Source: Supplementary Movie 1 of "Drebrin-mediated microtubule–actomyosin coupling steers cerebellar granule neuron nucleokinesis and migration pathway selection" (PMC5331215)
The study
The authors use cultured cerebellar granule neurons (CGNs) from postnatal day 7 mice, and cerebellar slices, to ask how microtubules and the actin-myosin cytoskeleton work together as neurons migrate. They use live super-resolution and lattice light-sheet microscopy and alter the linker protein drebrin.

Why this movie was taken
It introduces lattice light-sheet imaging of a neuron with a glial cell in culture; no drebrin perturbation is described and drebrin is not labelled. Green is a CGN expressing GPI-pHluorin, a pH-sensitive probe that labels only the outer surface of the plasma membrane. Orange is a cultured cerebellar glial cell expressing GPI-pH Tomato, a membrane label. Single panel: a 3D rendering of deconvolved volumes, planes 0.4 apart (unit not given, probably µm). Stacks were taken every 17 s; 125 frames, so about 35 min if each frame is one stack (not stated). No clock or scale bar is visible in the frames supplied.

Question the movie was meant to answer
How do the surface of the neuron and its contacts with the glial cell behave over time?

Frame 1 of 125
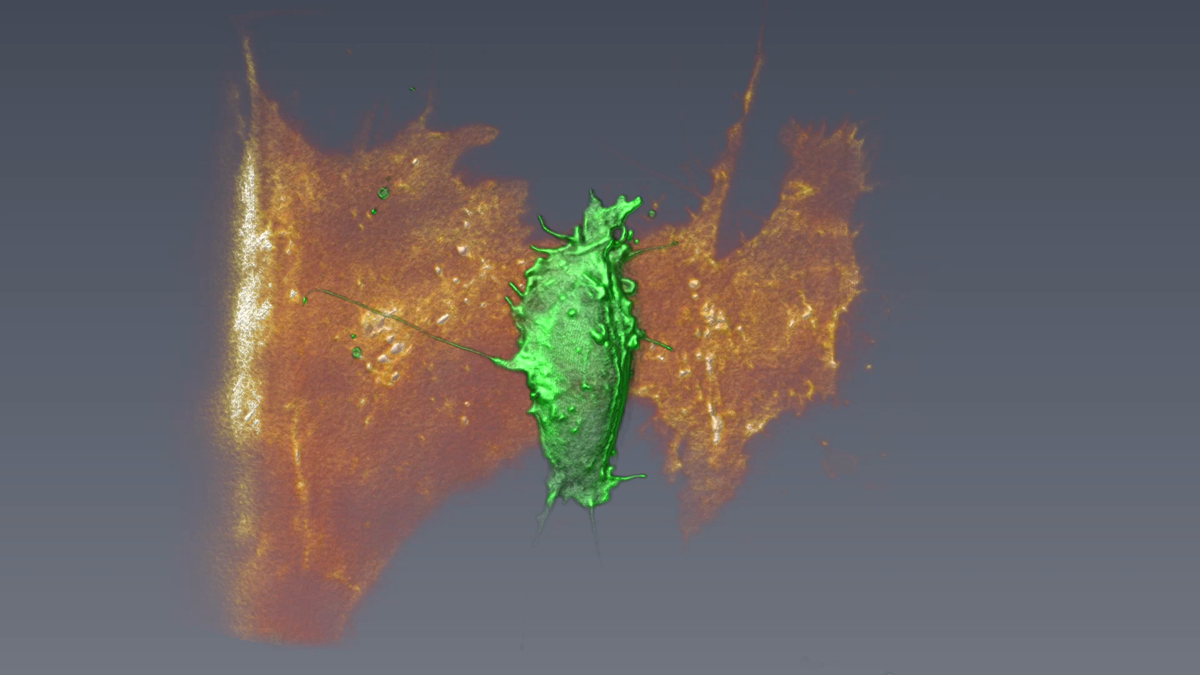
The system is a cerebellar granule neuron meeting a glial cell in culture. In the developing cerebellum, these neurons migrate along glial fibres: actin-rich protrusions explore and grip the surface, while actomyosin and microtubules pull the soma and nucleus along. Here the glial partner is a spread, flattened cell, so the neuron meets a broad membrane instead of a fibre. Both probes are GPI-anchored membrane labels. GPI-pHluorin reports the neuron's outer surface, so cytoskeletal activity can only be inferred from the shapes it pushes out. The movie asks how that surface and its glial contacts change.

At the start the neuron is already exploring in many directions. Its spindle-shaped soma bears finger-like filopodia, small knobs and long ridges, probably folds of membrane over cortical actin. One end spreads into a broader, ragged protrusion, and the other tapers into short, thin extensions, so the cell is elongated, but one frame cannot say which end leads. From its flank, a cone-shaped base narrows into a very fine process that reaches far across the glial cell, though overlap in this view does not prove adhesion. The small neuron-labelled particles lying apart from the soma may be shed membrane or debris. The glial cell has thin, pointed margins and scattered membrane-rich spots, possibly folds or vesicles.

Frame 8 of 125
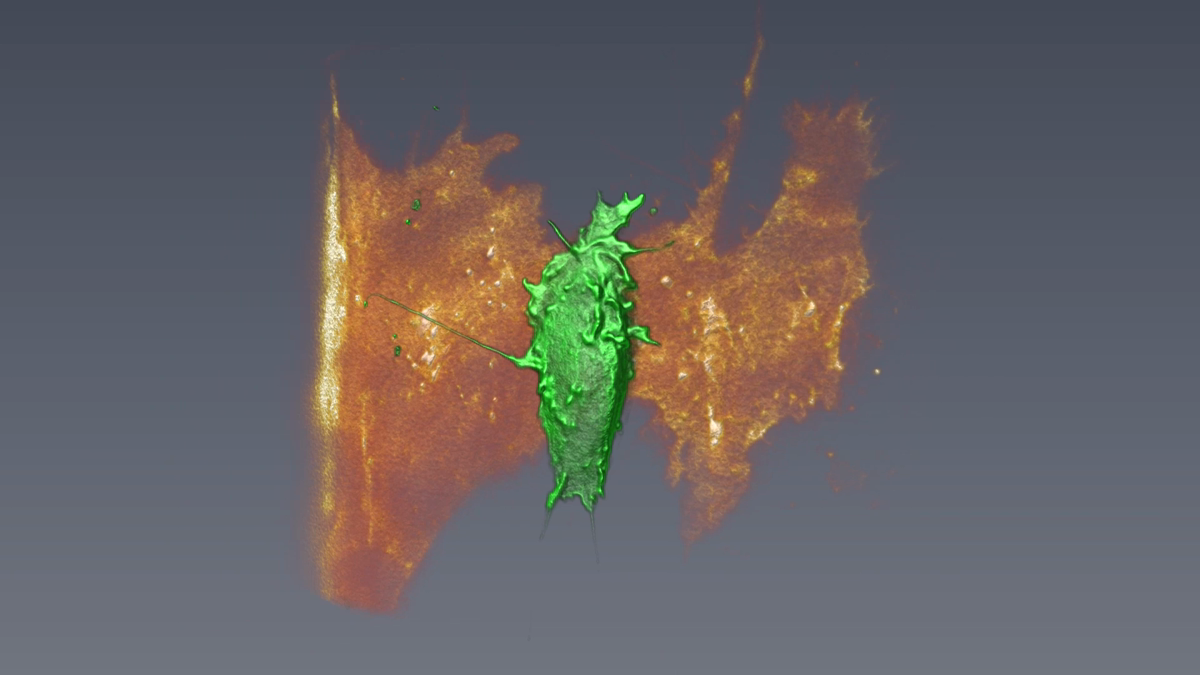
The neuron is remodelling its surface without moving its soma, as expected of fast cortical actin turnover before or between translocation steps. Slender filopodia on its flanks have given way to blunter, folded protrusions, the long ridges on one side have broken up, and the tapered end has lost a sideways filopodium and now carries short prongs. Local actin polymerization and disassembly, perhaps with myosin tension, could do this. The surface holds still, changes in one step, then holds again, so several frames probably show one stack and the 35 min estimate is doubtful.

The fine process across the glial cell barely changes, staying straight and about as long. It is therefore more stable than the filopodia, probably anchored at its far end, though adhesion remains unproven. The forked protrusion at the broader end also persists.

The glial cell's apparent narrowing is mostly the view rotating, not contraction; some of its membrane-rich spots do rearrange, possibly through vesicle movement or membrane folding.

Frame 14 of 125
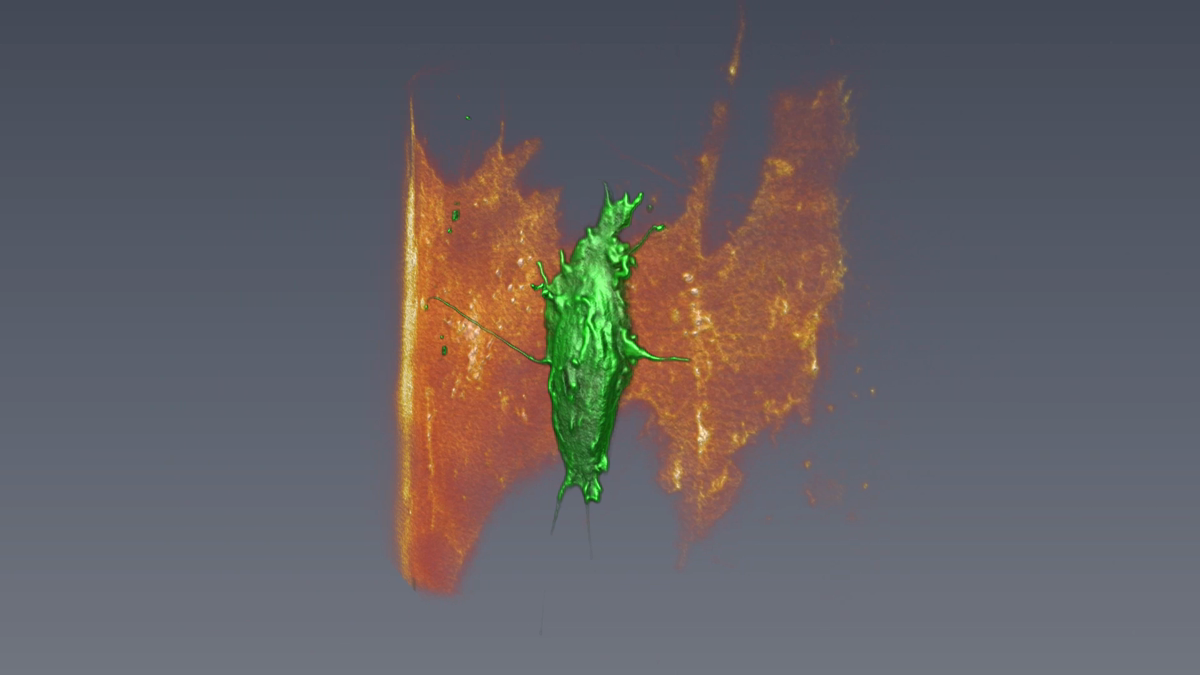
The neuron is still replacing its short protrusions while its soma keeps its place against the glial cell, so this is exploration and cortical remodelling without visible translocation. A small filopodium appears on the flank near the tapered end, then is gone by the next large change. In that change, a blunt flank protrusion near mid-soma is replaced by a long, fine process with a cone-shaped base, probably by rapid actin polymerization pushing the membrane out over the glial surface.

On the opposite flank, the older fine process keeps its length while its cone-shaped base shrinks. Its shaft therefore outlasts the base, consistent with distal anchorage, perhaps as cortical actin or tension at its root changes. The soma's folds now run more lengthwise, possibly reflecting cortical tension; its narrowing may partly be rotation.

The surface holds for about five frames between changes. If each hold is one consecutive 17 s stack, the movie spans nearer 7 min than 35.

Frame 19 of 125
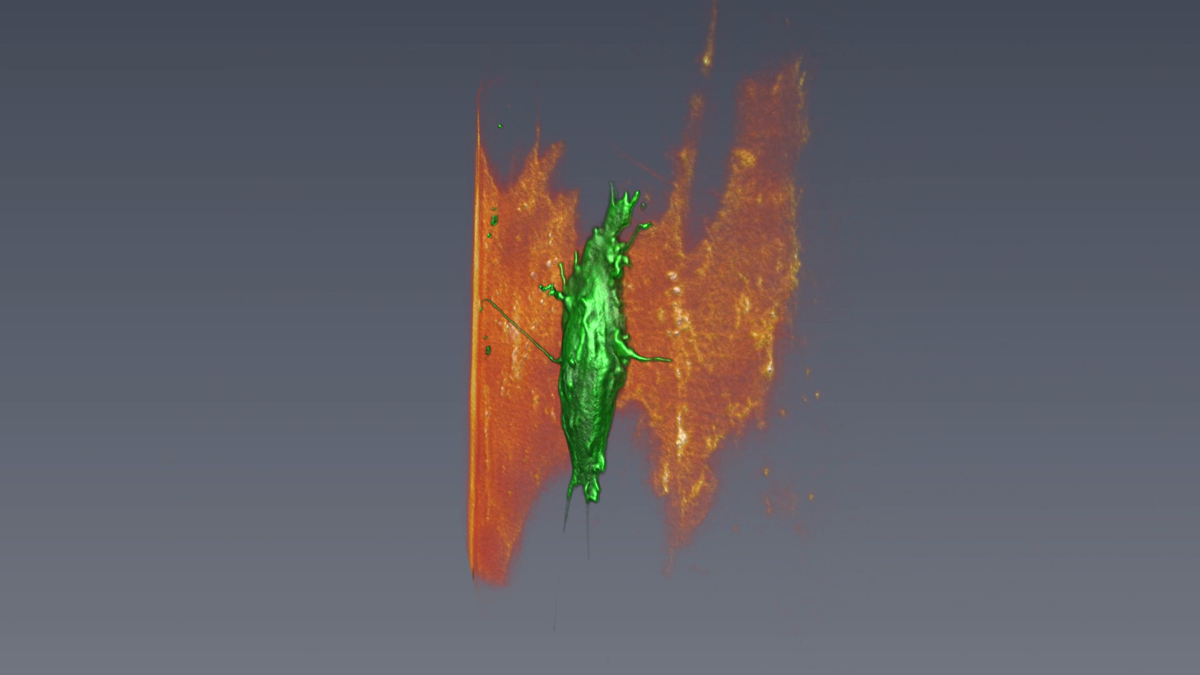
Neither cell visibly remodels over this interval. The neuron keeps the same folds, flank filopodia, forked protrusion at its broader end and thin prongs at its tapered end, and the new cone-based process neither grows nor retracts. Soma and glial cell narrow smoothly as the view turns, so this is not contraction.

This stillness says little about the cortex, because all six frames probably show the same stack. The new process therefore cannot yet be called stable. The hold is one frame longer than the five-frame holds before it, which still puts the movie nearer 7 min than 35, if the stacks are consecutive.

The rotation does help with contact: the tip of the long, fine process shifts with the nearby glial membrane spots, while the soma hardly moves. The tip therefore probably lies close to the glial surface, which strengthens the case for a distal contact without proving adhesion.

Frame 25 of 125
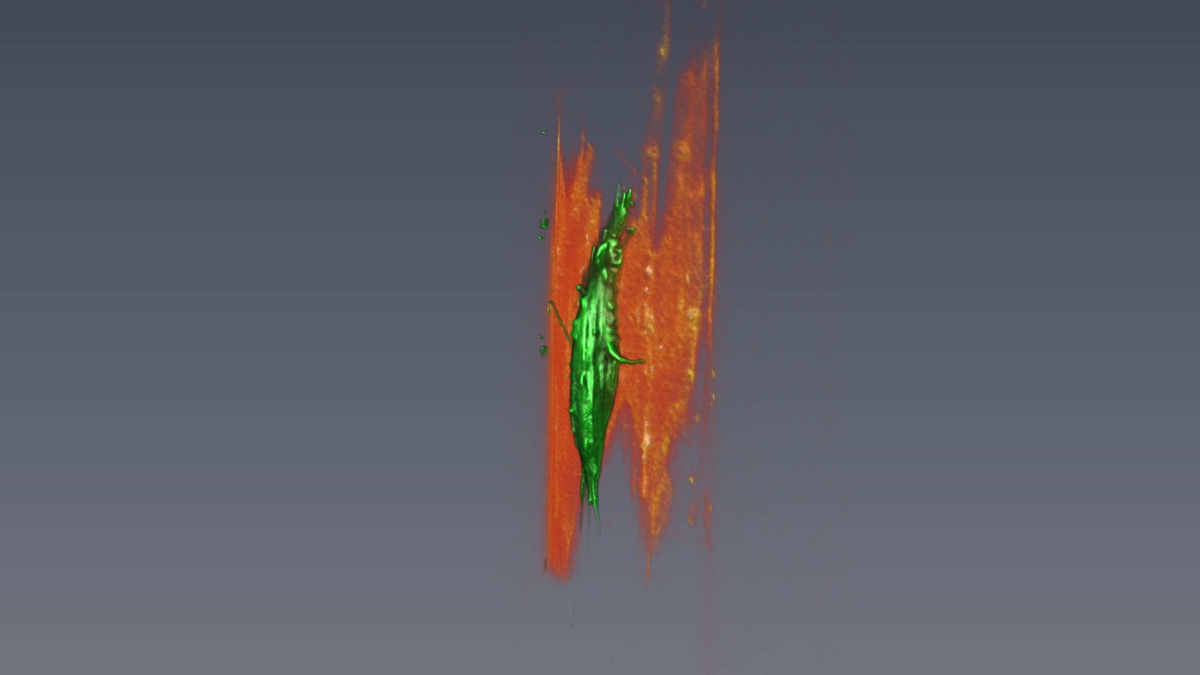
The neuron goes through two more rounds of cortical remodelling, still without visible soma translocation. In the first, the branched filopodia on one flank give way to a single hooked protrusion, while the opposite knobs become a curled, ring-like fold. In the second, the hook retracts to a low bump, the curl persists, and the end opposite the forked protrusion draws its flared, pronged tip into a narrow point. Actin disassembly and local myosin tension probably drive these losses, whereas the smooth narrowing of both cells is rotation.

The newer cone-based process survives both rounds, so it outlasts its neighbours. Its tip stays beside the same glial membrane spots as the view turns, suggesting it lies near the glial surface, though adhesion remains unproven. The older fine process also persists, with its tip bent over at the far end. As the sheet foreshortens, this tip converges on the sheet's edge, as something lying in the plane of the sheet should, whereas the nearby shed particles pass outside the edge and so sit off the sheet. The case for a distal contact therefore holds, still without proof of adhesion.

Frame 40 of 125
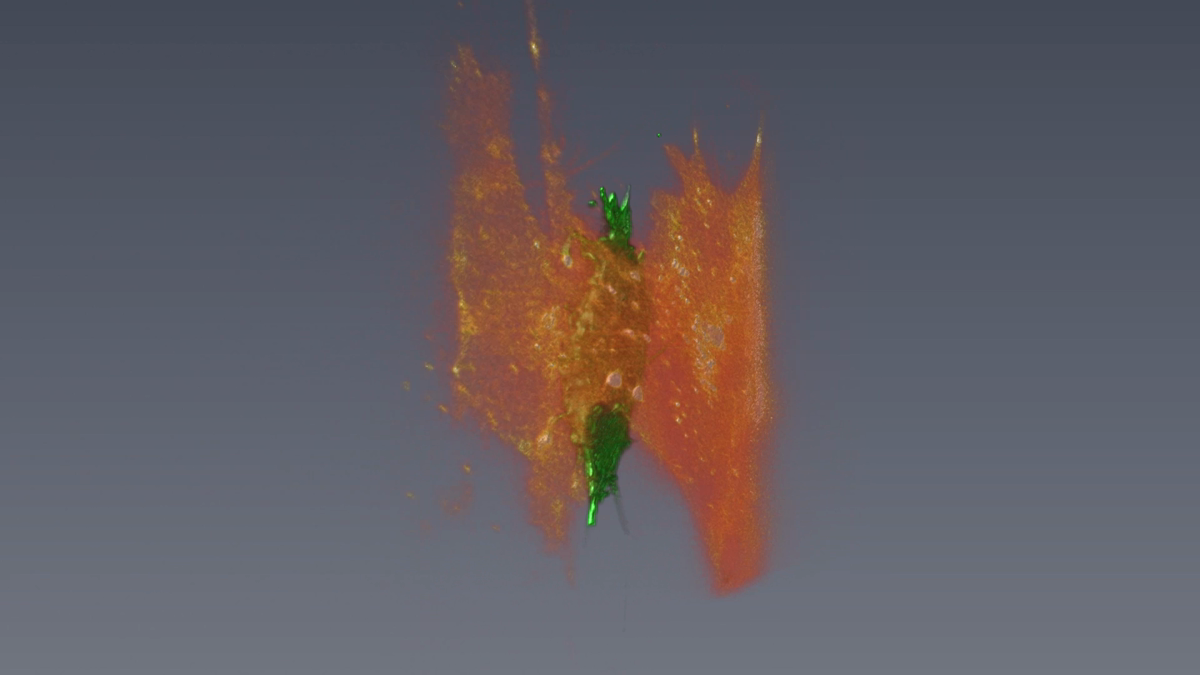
The neuron lies on one face of the glial cell and is not wrapped by it. Edge-on, its soma forms a shallow dome against a thin glial sheet, with no visible gap, and both ends slope down toward it. This suggests a broad, flat contact, though adhesion molecules are unlabelled and a gap below resolution would be missed. Turning the view to the other face then puts the glial membrane in front of the soma, so the apparent covering is not engulfment.

From this side, the forked end and the tapered end both emerge past notches in the glial margin. The glia therefore backs the middle of the neuron, while the tips probably meet the dish or unlabelled cells.

Most of the cortex is too hidden to judge, but the edge is still being rebuilt. At the last frame, a stout, rod-like tip replaces a thin thread at the tapered end, a fine strand from the flank now reaches a glial membrane-rich spot, and a hooked process near the fork touches another. Actin assembly could push these out. No long filopodium rises from the soma's free face edge-on, so the fine processes probably run along the sheet. The shed particles sit off it on the neuron's side, and the soma shows no clear translocation.

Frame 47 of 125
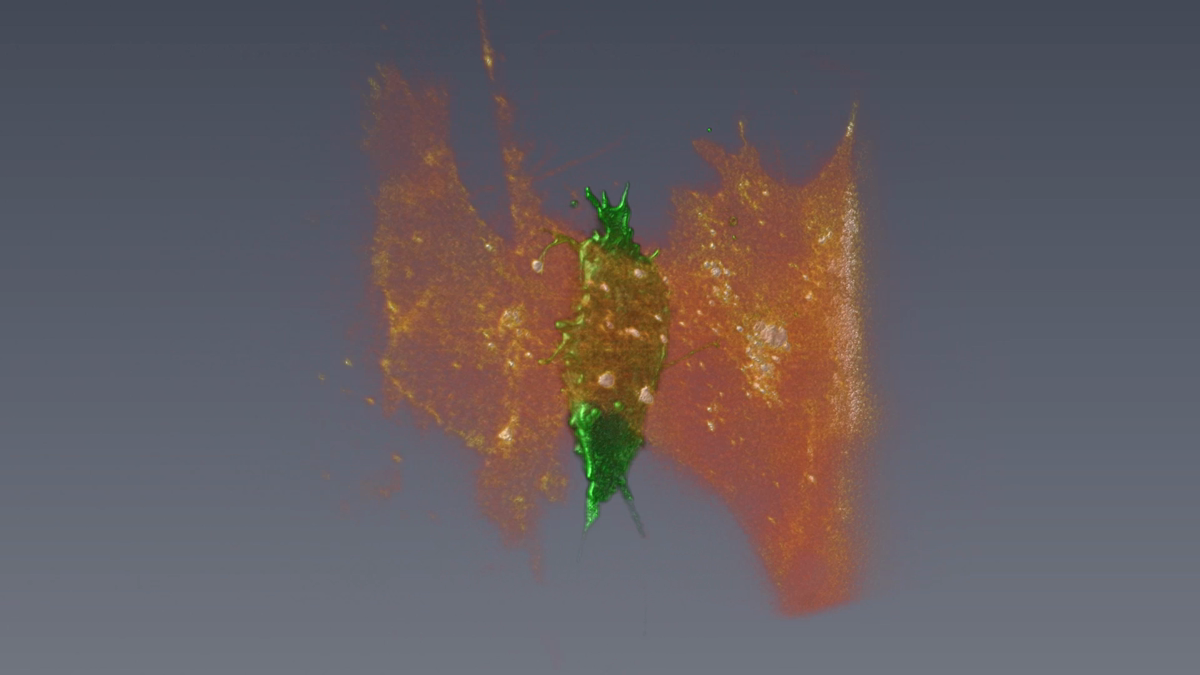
The neuron is remodelling its edge again while its soma stays seated on the glial sheet; the broadening of both cells is the view turning. In one abrupt change, short, knob-tipped filopodia become clear along one flank, while a fine strand running from the same flank to a glial membrane-rich spot is lost. At the two-pronged end, the rod-like tip becomes a broader taper while its thin neighbour persists; at the opposite end the prongs splay. Local actin assembly and disassembly probably drive this exchange.

Not every protrusion turns over. A hooked process near the splayed end survives the change, its tip still on the same rounded glial spot as the view rotates, which makes it a good candidate contact. A faint process also still crosses the glia from the opposite flank. Adhesion could stabilize both, but it is unlabelled.

Rounded glial spots overlying the soma hold their places, perhaps as folds or vesicles in the sheet beneath the neuron.

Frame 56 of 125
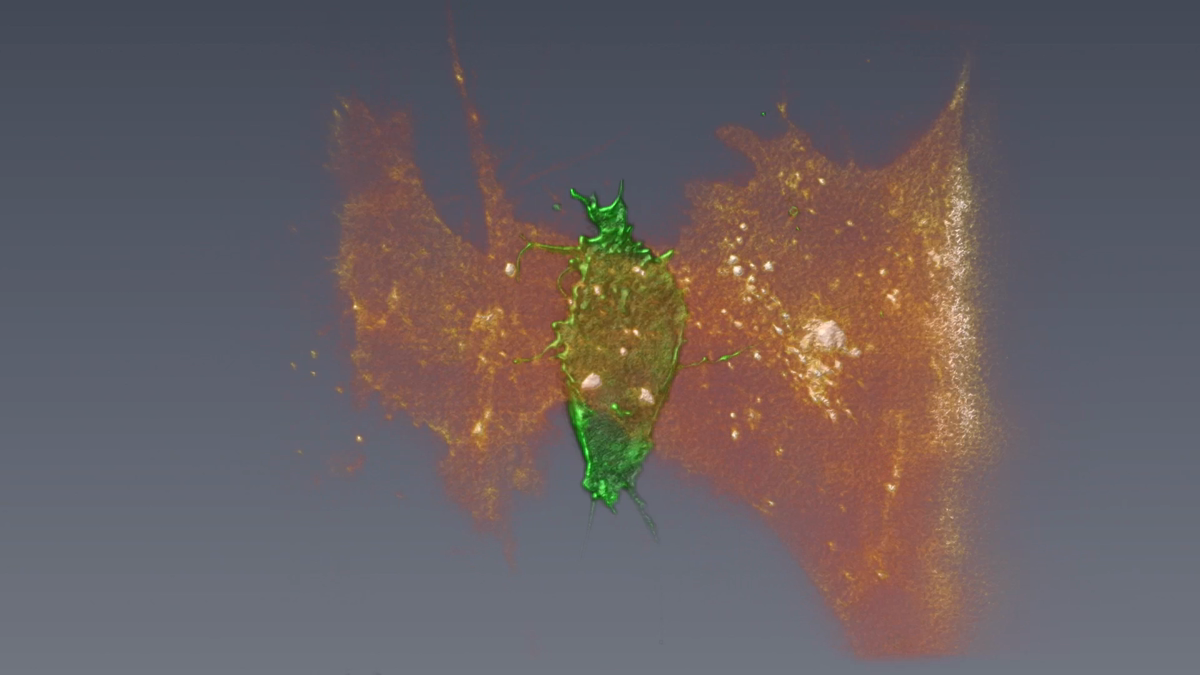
The neuron keeps its soma seated on the glial sheet while its two ends reshape, so it is still exploring without visible translocation. In a first abrupt change, the tapered tip beside the thin prong pulls back to a blunt, ragged edge, while the prong persists. Local actin disassembly or myosin-driven retraction could do this. In a second, the opposite end's prongs reorganize into a spread fork, and curved filopodia stand out along the flank.

The hooked process survives both rounds. Its shaft straightens and its bent tip remains beside the same glial spot, as expected if the tip is held while the shaft comes under tension, although adhesion remains unproven. Across the soma, the faint process becomes a clear, beaded filopodium reaching toward the glial cell's large membrane-rich cluster; turning of the view probably explains some of this clarity.

Smaller glial spots over the soma rearrange while the two largest persist, so my statement that these spots hold their places applies only to the largest. Vesicle traffic or refolding could explain this.

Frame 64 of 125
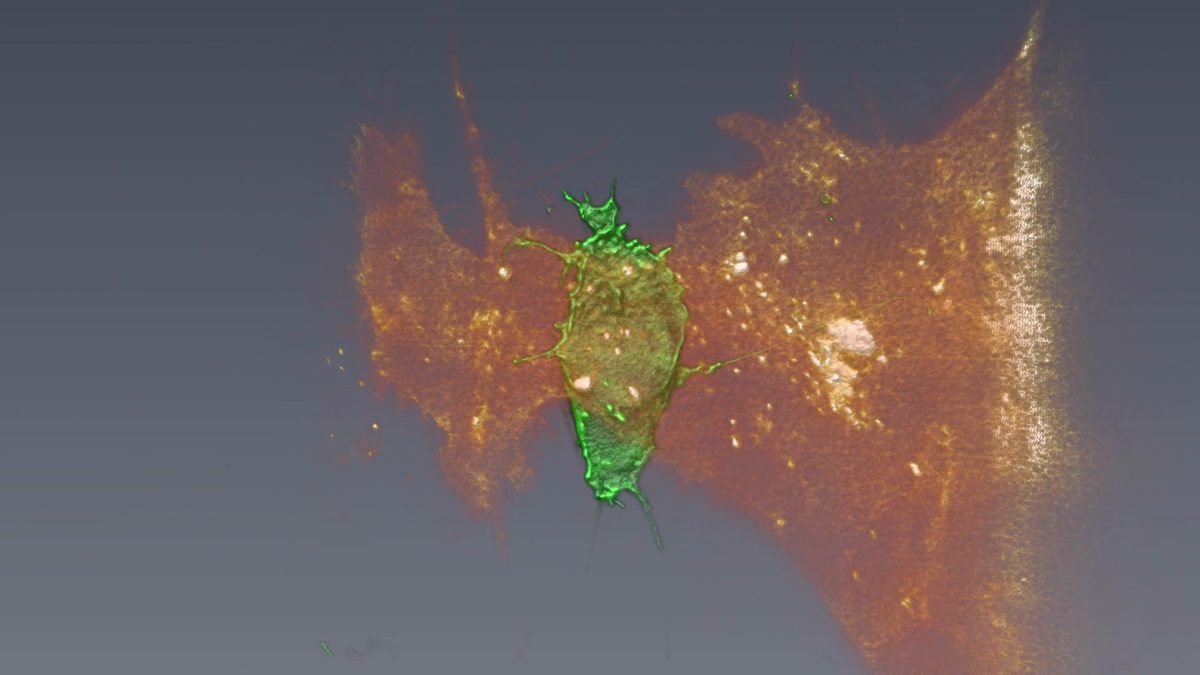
The neuron goes through one abrupt round of remodelling, with its soma still seated on the glial sheet, and its hooked process keeps its place at the glial spot. The shaft bows outward and its bent end thins, but the bend still arches down to the top of the same spot, and a faint tail runs on past the spot's other side. The contact candidate therefore survives another round, with membrane perhaps drawn out of the bend or its actin core thinning; adhesion is still unproven.

On the opposite flank, the beaded filopodium gains a broad, branched base and a hair-thin extension toward the large glial cluster. Actin assembly at its root, or tension drawing membrane outward, could produce this shape, but contact with the cluster is not shown. The curved flank filopodia shorten or disappear, the forked end becomes more web-like, and the thin prong at the blunt end persists.

In the same step, the glial cluster and nearby spots rearrange, possibly through vesicle traffic or refolding. The glial cell's apparent spread is rotation, and its straight, bright edge is probably the imaging boundary.

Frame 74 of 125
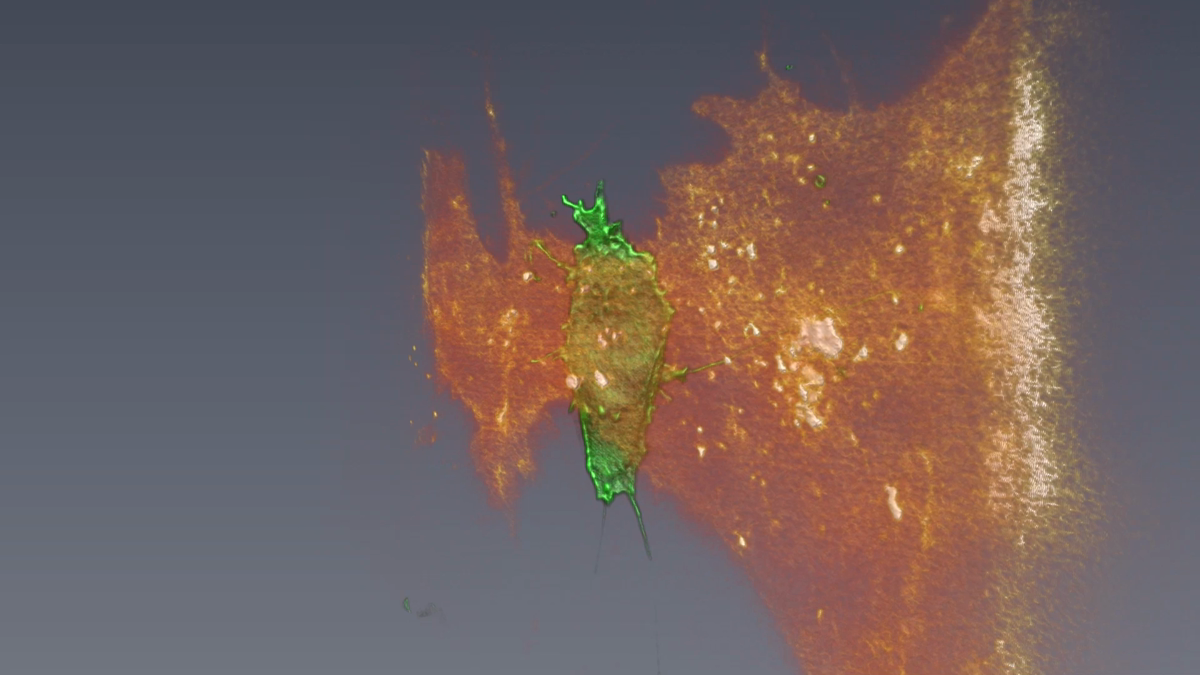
The neuron keeps its seat on the glial sheet through two more rounds of remodelling, in which its hooked process reaches past its glial spot and then breaks off short of it. In the first round the bent end becomes a thin thread that passes beside the spot and extends well beyond it. In the second, the bend ends as two short threads short of the spot, while a small piece of neuronal membrane remains against the spot. The middle of the bend may have retracted or thinned below detection; a tip left in place would fit adhesion there, which is not labelled.

On the opposite flank, the longest process survives both rounds. It runs on past the glial cell's large membrane-rich cluster and fades near a small neuron-labelled particle, so it is probably the fine process of the opening frames seen from the other face. The forked end draws from a web into a slimmer fork, and the thin prong at the opposite end persists. The soma's narrowing is mostly rotation.

In the glia, bright bodies appear beside the cluster in the first round and shift in the second, suggesting vesicle traffic or refolding. A ring-shaped neuron-labelled particle over the sheet stays bright, so it is probably a membrane fragment outside acidic glial compartments.

